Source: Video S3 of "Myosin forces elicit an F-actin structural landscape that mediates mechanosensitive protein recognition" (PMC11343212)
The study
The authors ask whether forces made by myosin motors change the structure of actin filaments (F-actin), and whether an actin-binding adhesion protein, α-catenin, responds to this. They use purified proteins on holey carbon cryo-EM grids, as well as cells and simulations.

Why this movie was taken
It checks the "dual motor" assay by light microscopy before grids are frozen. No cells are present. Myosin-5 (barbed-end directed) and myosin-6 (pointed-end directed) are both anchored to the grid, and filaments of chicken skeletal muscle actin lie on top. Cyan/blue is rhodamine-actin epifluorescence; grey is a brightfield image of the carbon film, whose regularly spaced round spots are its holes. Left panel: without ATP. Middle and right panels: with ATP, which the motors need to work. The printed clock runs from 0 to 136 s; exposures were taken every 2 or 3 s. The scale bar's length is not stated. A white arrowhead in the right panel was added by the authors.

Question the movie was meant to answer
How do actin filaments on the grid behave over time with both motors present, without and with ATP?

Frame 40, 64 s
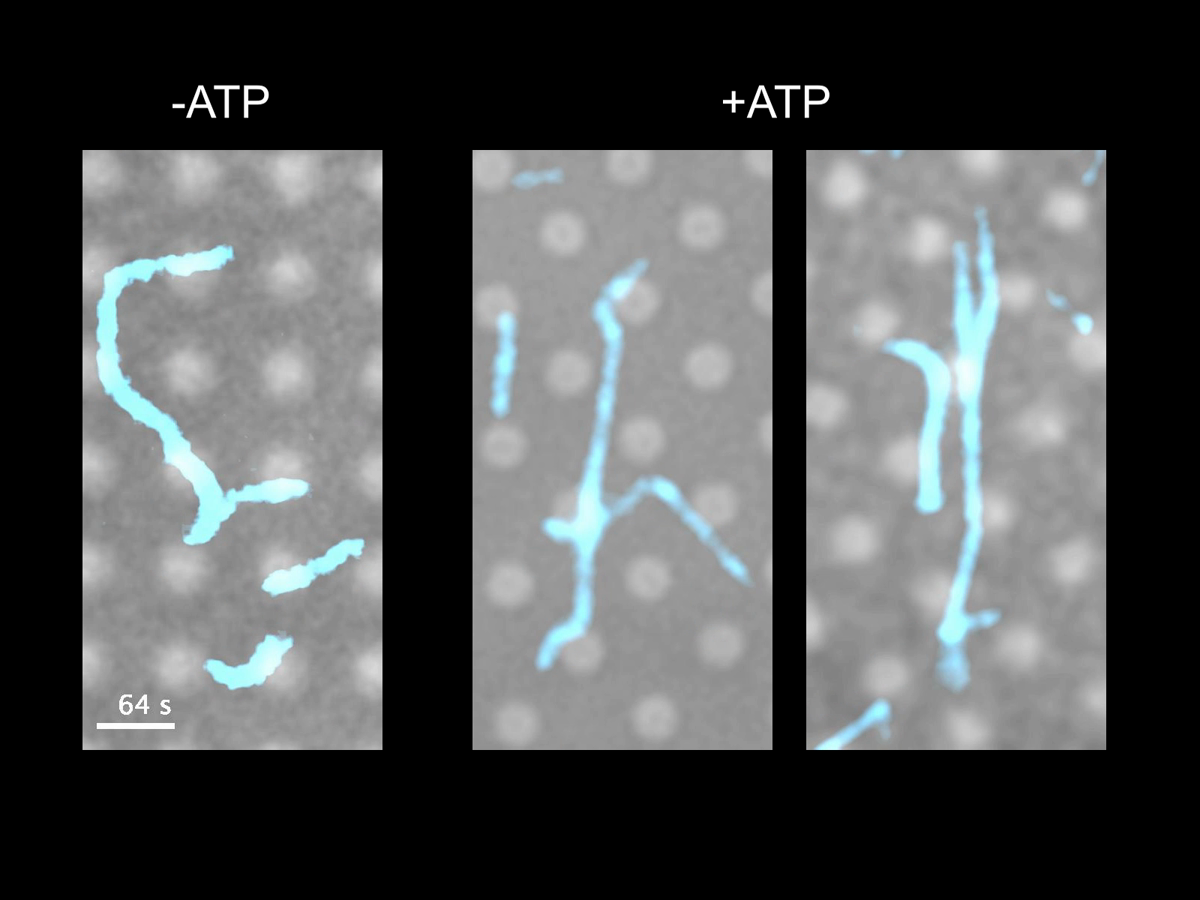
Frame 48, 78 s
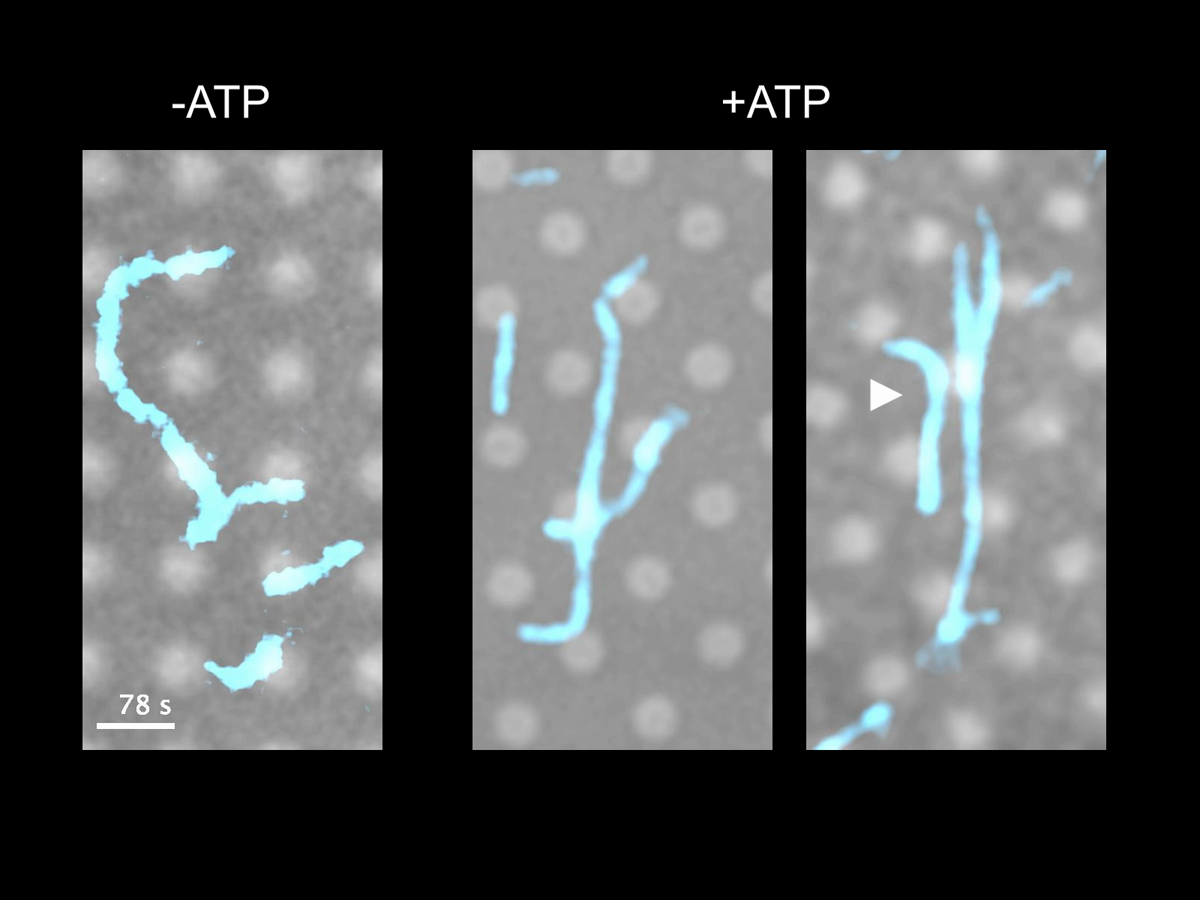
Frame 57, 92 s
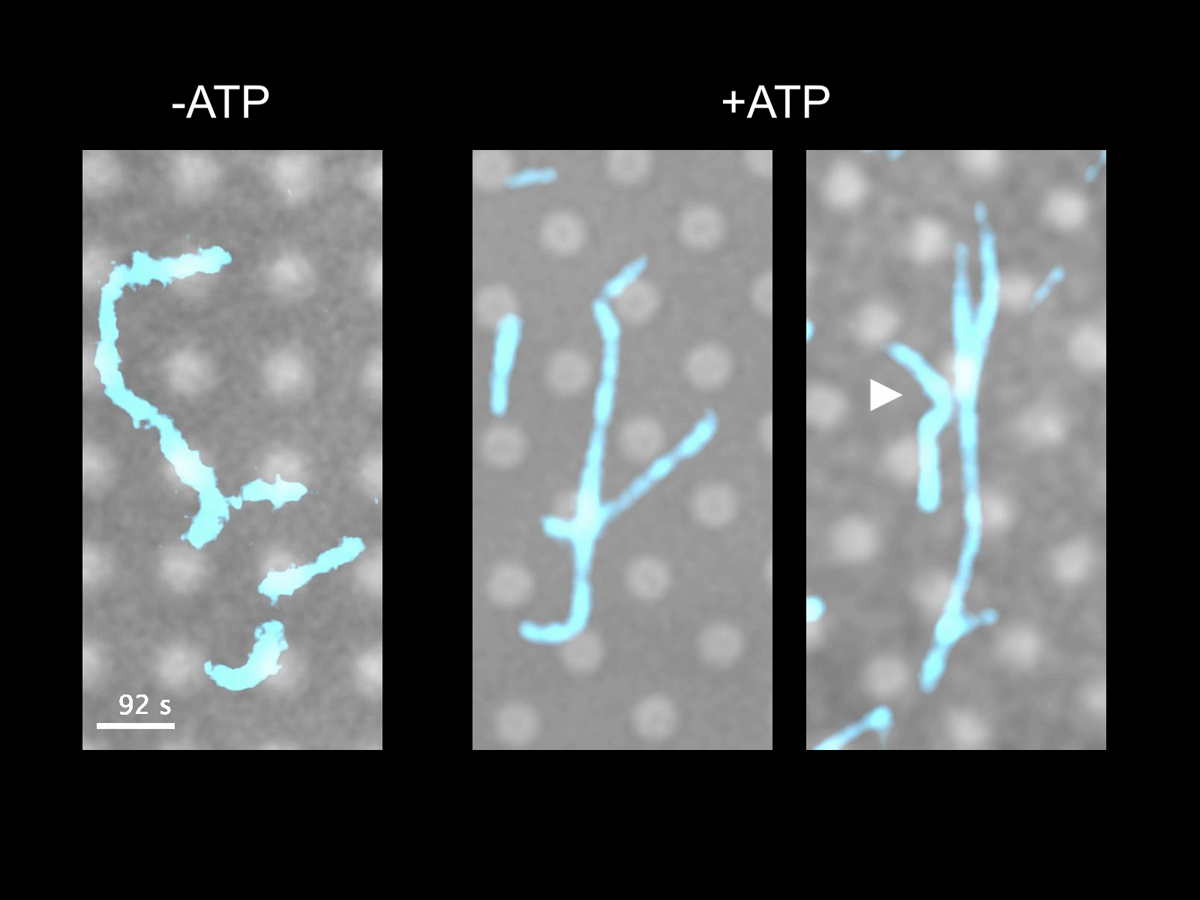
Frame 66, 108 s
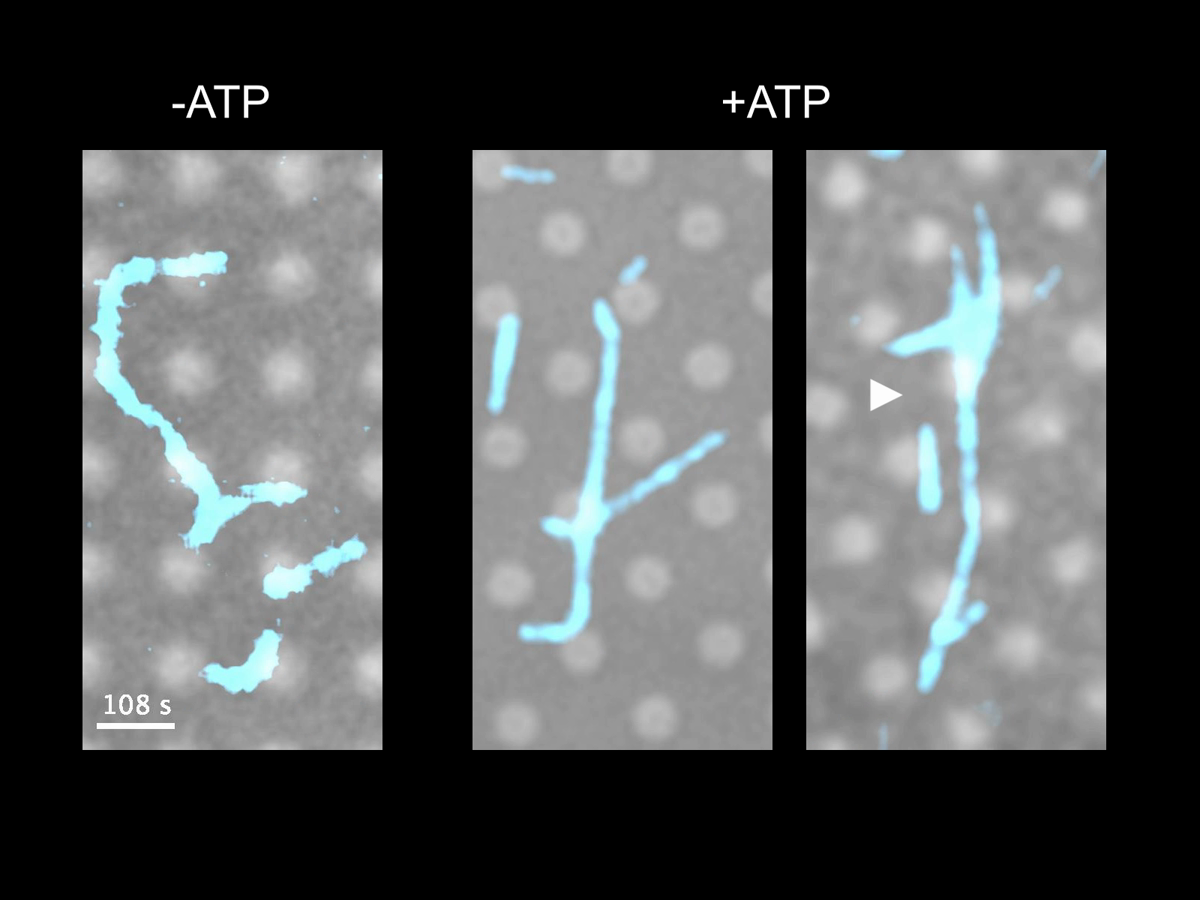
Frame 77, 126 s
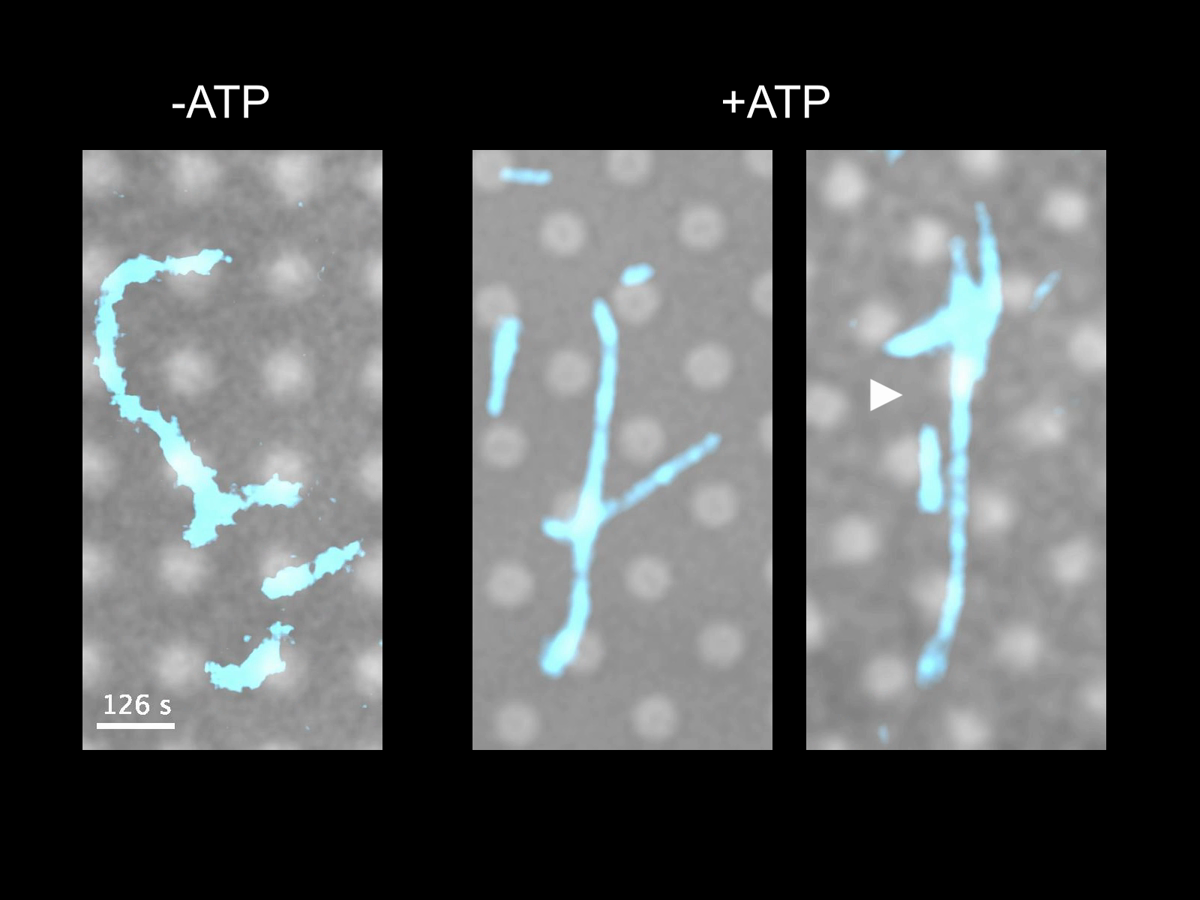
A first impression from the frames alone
The bundle seems to break where its bent part meets the gripped lower rod, not at the elbow crown, and the released piece springs straight. At 92 s the bundle runs inward to an elbow crown, back along a short oblique leg, then into the upright lower rod. At 96 s the remaining lower rod begins at about the bottom of that oblique leg. The oblique leg and elbow are therefore probably part of the released upper piece. By 100 s that piece is roughly as long as the upper leg plus oblique leg, and it looks straight. The elbow was thus probably an elastic bend and not a failed hinge. The bundle may have failed at the edge of the region held by motors, where bending and shear concentrate. This refines note 10, which placed the break simply just below the elbow. A motor-density boundary or hole rim at that point would be an attractive cause. The 96 s exposure is smeared, so the assignment is by eye.

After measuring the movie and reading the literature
Actin bundle snaps at second bend, not elbow
In one filmed break, a Z-shaped bundle of actin on a motor-coated grid snapped at its second bend, where the moving part met a segment that stayed still, and not at the sharper elbow, which straightened once released.

This rests on one event, and its cause is untested: motors are not imaged in this movie, and no other break examined clearly repeats it.

Myosin-5 and myosin-6, pulling toward opposite ends of actin, bend and break bundles on the grid. The authors marked one break. The question is where along the bundle it fell.

The bundle is first a smooth hook whose lower end swings aside and returns (frames 51-52). From frame 53 it is a Z: a straight upper leg, a sharp elbow beside a neighbouring bundle, a short oblique leg and an upright lower rod. A Z has two bends of opposite sign. Over about 8 s both sharpened, the elbow from 0.037 to 0.060 per pixel and the counter-bend from 0.033 to 0.052. Then it snapped.

Length bookkeeping locates the break. The two pieces match the original contour once two new blurred ends are allowed for. The break lies 18-44 pixels beyond the elbow and within -9 to +1.5 pixels of the counter-bend, under all nine settings. The elbow and oblique leg left with the upper piece, whose far end emerged past the neighbour, and which became nearly straight within one or two exposures. The elbow was therefore an elastic bend, and the first reader's observation is right.

A further test asked where the bundle was still. While the Z tightened, the rod did not drift from about y=442 to 472, but drifted above about y=436; the break is at about y=432. The earlier swing, which the same measurement detects, pivoted around the top of this zone. So the break is at the edge of a still segment, as the reader guessed. It is also the second curvature maximum. A clamp edge would produce both, so this event cannot choose between grip edge and curvature. A weak joint hidden by the saturated display remains possible. A hole rim is not a special cause, since break and elbow are equally far from rims.

Against a general rule: the elbow was sharper than the break site, and the middle panel's bundle broke at or beside its sharpest bend. In Video S4 one straight bundle broke without bending and the other is unreadable.

The paper reports severing but, in what was examined, not its position. Breakage at sharp turns is common experience; pinned, bent microtubules breaking away from simple curvature rules, and motors acting as temporary clamps, are described. What is left is one well-measured case.

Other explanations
1. Chance, a weak spot, light damage, or a joint between staggered filaments at the second bend (about 22%). For: one event; the new end is narrower (19-20 px against 27-29 px near the bottom); display saturation hides filament number. Against: coincides with a curvature maximum that grew for 8 s and with the still-zone edge.

2. Hole rim set the site (about 6%). Break about 0.24 um outside one rim; the unbroken crown about 0.25 um outside another (scale assumed from a 2.5 um pitch). Rim distance does not discriminate.

3. Break at the crown followed by shortening, or stub belonging to the neighbour (about 2%). Needs pieces of about 120 and 95 px; seen 91 and 122. Stub absent before.

4. Tensile break: unlikely, since the bundle was bent and slack; S4 pointed-end shows a straight break.

5. Splicing or repeated-frame artefact: excluded by separate exposures and unchanged neighbours.

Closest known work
Nearest: PMC7948409 (opened). It says filaments in motility assays usually break when they make sharp turns, and that actin resists extension but not shear caused by bending. Same principle. Left as new: one mapped case with two bends, in which the less sharp bend beside a still segment failed and the sharper one recoiled.

PMC9719553 (opened): kinesin-driven microtubules break when pinned and strongly bent; high curvature alone rarely breaks them; lateral strain can peak far from maximum curvature. Nearest in idea; different polymer and motor.

PMC12056559 (opened): simulated motors near a pin act as a transient 'dynamic clamp'. Breakage not treated in the passages read.

PMC3545444 (opened): myosin filaments buckle and break actin; no clamp edge in the passages read.

PMC10111394 (opened): review citing more efficient severing in bent regions.

PMC13233326 (opened): published version of the source.

PMC3529094 and PMC5479148 (buckling and severing; strain and severing): requested, not in the open collection, so not checked.

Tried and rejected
Break at the elbow crown: rejected under all 9 settings. Hole rim as cause: break and crown equally far from rims (a first script failed). First left-leg angles were contaminated by bright holes and the arrowhead; redone. S4 barbed-end loop: overlap, not scoreable. Middle-panel break: gap about (609,292), crown (601-605,302), about 12 px apart, not resolvable; other bends there opened without breaking (lower hook, frames 71-72; side branch, 42-47). Filament counting from intensity: not attempted, display saturated.

